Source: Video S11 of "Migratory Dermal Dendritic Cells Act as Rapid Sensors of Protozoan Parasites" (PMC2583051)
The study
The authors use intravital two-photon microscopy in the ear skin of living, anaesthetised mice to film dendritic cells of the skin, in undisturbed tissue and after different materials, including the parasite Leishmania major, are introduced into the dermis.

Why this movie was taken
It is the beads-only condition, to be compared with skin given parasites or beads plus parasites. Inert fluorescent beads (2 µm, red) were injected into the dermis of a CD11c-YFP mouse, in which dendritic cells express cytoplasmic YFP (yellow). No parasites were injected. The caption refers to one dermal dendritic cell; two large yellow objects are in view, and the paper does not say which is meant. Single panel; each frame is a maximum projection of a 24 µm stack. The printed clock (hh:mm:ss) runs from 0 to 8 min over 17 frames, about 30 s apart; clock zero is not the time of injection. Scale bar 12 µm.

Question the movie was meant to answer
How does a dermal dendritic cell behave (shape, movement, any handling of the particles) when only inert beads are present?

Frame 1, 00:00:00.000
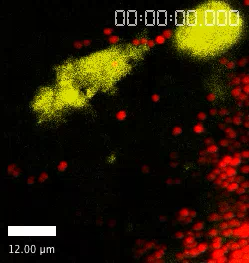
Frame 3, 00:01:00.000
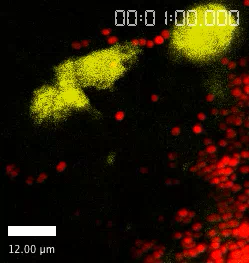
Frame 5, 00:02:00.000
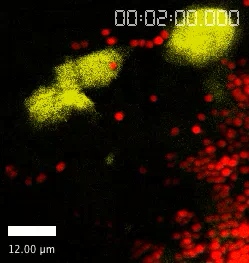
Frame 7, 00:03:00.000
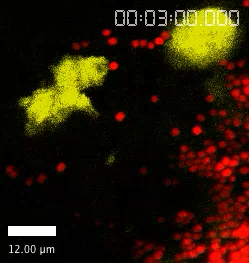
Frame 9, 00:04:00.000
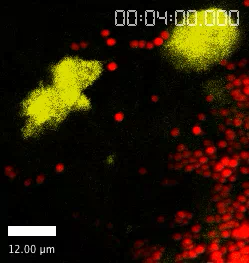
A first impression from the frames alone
The YFP-poor spot arises where the cell parts from the bead and is about bead-sized: an emptied pocket?. Seen: the overlapping bead looks orange at first. At frame 5 it looks nearly pure red although YFP surrounds most of it. By frame 7 the cell edge has cleared the bead, and a dark spot of about 2 µm lies in the cytoplasm right beside it, later moving inward with the rear. The notes treat the spot as a vacuole or fold but do not link its origin to the bead. Inference: the bead may have sat in a membrane pocket or incomplete phagocytic cup that let go of it, leaving a collapsed fold or a sealed, fluid-filled vacuole. That would be sampling and rejection of an inert particle rather than simple indifference. It is established that phagocytic cups can fail to close and that dendritic cells perform macropinocytosis.

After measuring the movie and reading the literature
Dark spot beside a bead, origin unsettled
In one skin dendritic cell a small dark spot appears beside a plastic bead as the cell draws away from it; it is more likely a fold already present at the cell's ragged end than an emptied bead pocket, but the movie cannot settle this.

First, what could not be tested: whether YFP surrounds the bead in depth, and whether the spot is joined to the cell surface. Only a maximum projection exists. Everything below is one spot, one bead, one cell.

Seen. As the cell draws away from a bead that does not move, YFP over the bead falls from 188-199 (frames 1-3) to 58 at frame 5, while most of the surrounding ring stays at 80-168. By frame 7 the cell has cleared the bead, and a hole of 1.4-2.4 µm lies in its contracting end. Colours simply add in this movie, so opaque rendering is unlikely.

The origin. A notch is open at the cell's ragged end at frames 1-3, beyond the bead. Linking dark minima backwards from the later hole leads to this notch in 24 of 27 parameter settings, and no random start did the same. That suggests a fold that was there before the bead was uncovered.

Three results speak against treating this as settled. Forward linking from the notch reaches the hole in only 4 of 27 settings. Several candidate minima exist per frame once an extra filter is dropped. And the frame 5 dip, the central link, has the bead's shape and disappears when the bead is masked; frame 6 is weak too. My first version called the link unique and the pocket idea refuted; both statements are withdrawn.

Judgement. A passing fold that closes is still the best explanation, about 55%. A new hole unrelated to the bead takes about 22%, an emptied pocket about 15%, rendering or noise the rest. Holes are ordinary without bead contact: 29 detections in 25 of 62 frames of S10, none with red inside, and one cell followed in uninjected skin. They show that a hole needs no bead, not that this one had none. Fold versus fluid vacuole is untested.

Source paper and literature. Figure 7A prints this cell before and after it clears the bead, and Table 1 lists 2 intracellular beads against 79 nearby in 10 cells. Neither the legend nor the passages I read mention the spot. The nearest opened paper on particle release, PMC8585483, shows macrophages popping off soft opsonised particles, rarely stiff ones. Release of a rigid inert bead by a dermal dendritic cell would be new, but it is not shown here. Single z-slices of frames 3-8 would decide it.

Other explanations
1. Separate things: the frame 1-4 notch disappears, and the hole from frame 6-7 is a new fold or vacuole unrelated to the bead (about 22%). For: forward linking usually loses the notch; S10 has holes with no red. Against: backward linking in 24 of 27 settings.
2. Emptied pocket or incomplete phagocytic cup (about 15%). For: bead-shaped YFP loss at frame 5 with YFP on most sides; a dip 1.8 µm from the bead at frame 6 that survives masking; bead-like hole size. Against: no dip at the bead in frames 1-4, though overlying cytoplasm could mask one; bead not displaced. Parasite vacuoles in S9 do show as dips in projection (23 against ring 132; 62 against 148), though not at every red spot (for example 151 against 144), so failure to see a pocket excludes little.
3. Opaque rendering or channel subtraction (about 3%). Against: G 188-199 over the bead in frames 1-3, and S10 bead/ring G 85/103, 117/118, 108/122, 77/102, 92/96.
4. Noise or compression (about 5%). Against: in most frames no other interior pixel is as deep; a few are at frames 2 and 7 (fractions 0.002, 0.004).

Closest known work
PMC2583051 (opened): same movie; low bead uptake and uropod-like ends; not the spot.
PMC8585483 (opened): cultured RAW macrophages release soft opsonised particles by 'popping' (about 24% of events at 1.4 kPa, about 1% at 6.5 kPa). Same idea as the pocket reading; differs in cell, particle, and in showing actin and particle deformation. Left as new if the pocket were real: release of a rigid inert bead by a dermal dendritic cell in living skin, which is not shown here.
PMC9630563 (opened, review): immature dendritic cells make macropinosomes constitutively, at the cell front when migrating; a possible identity for a fluid vacuole.
PMC7948798 (abstract only, not opened): complement-receptor phagocytic cups.

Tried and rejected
Withdrawn from my first report: 'single candidate in every frame', and that the refuting condition (spot present before frame 5) was met; forward linking and bead masking did not support them. Rendering, noise and drift tested and disfavoured. The bead row at the second cell gave no usable overlap. Masking at frame 4 moves the minimum to (115,65), because the disc nearly touches the notch, so it is uninformative there. Whole-field hole counts in S3 mix cells and background and are not used. Cannot be run: single z-slices, membrane, F-actin or fluid dye. Figure 7 was viewed before the other movies were measured, so that order was not kept.

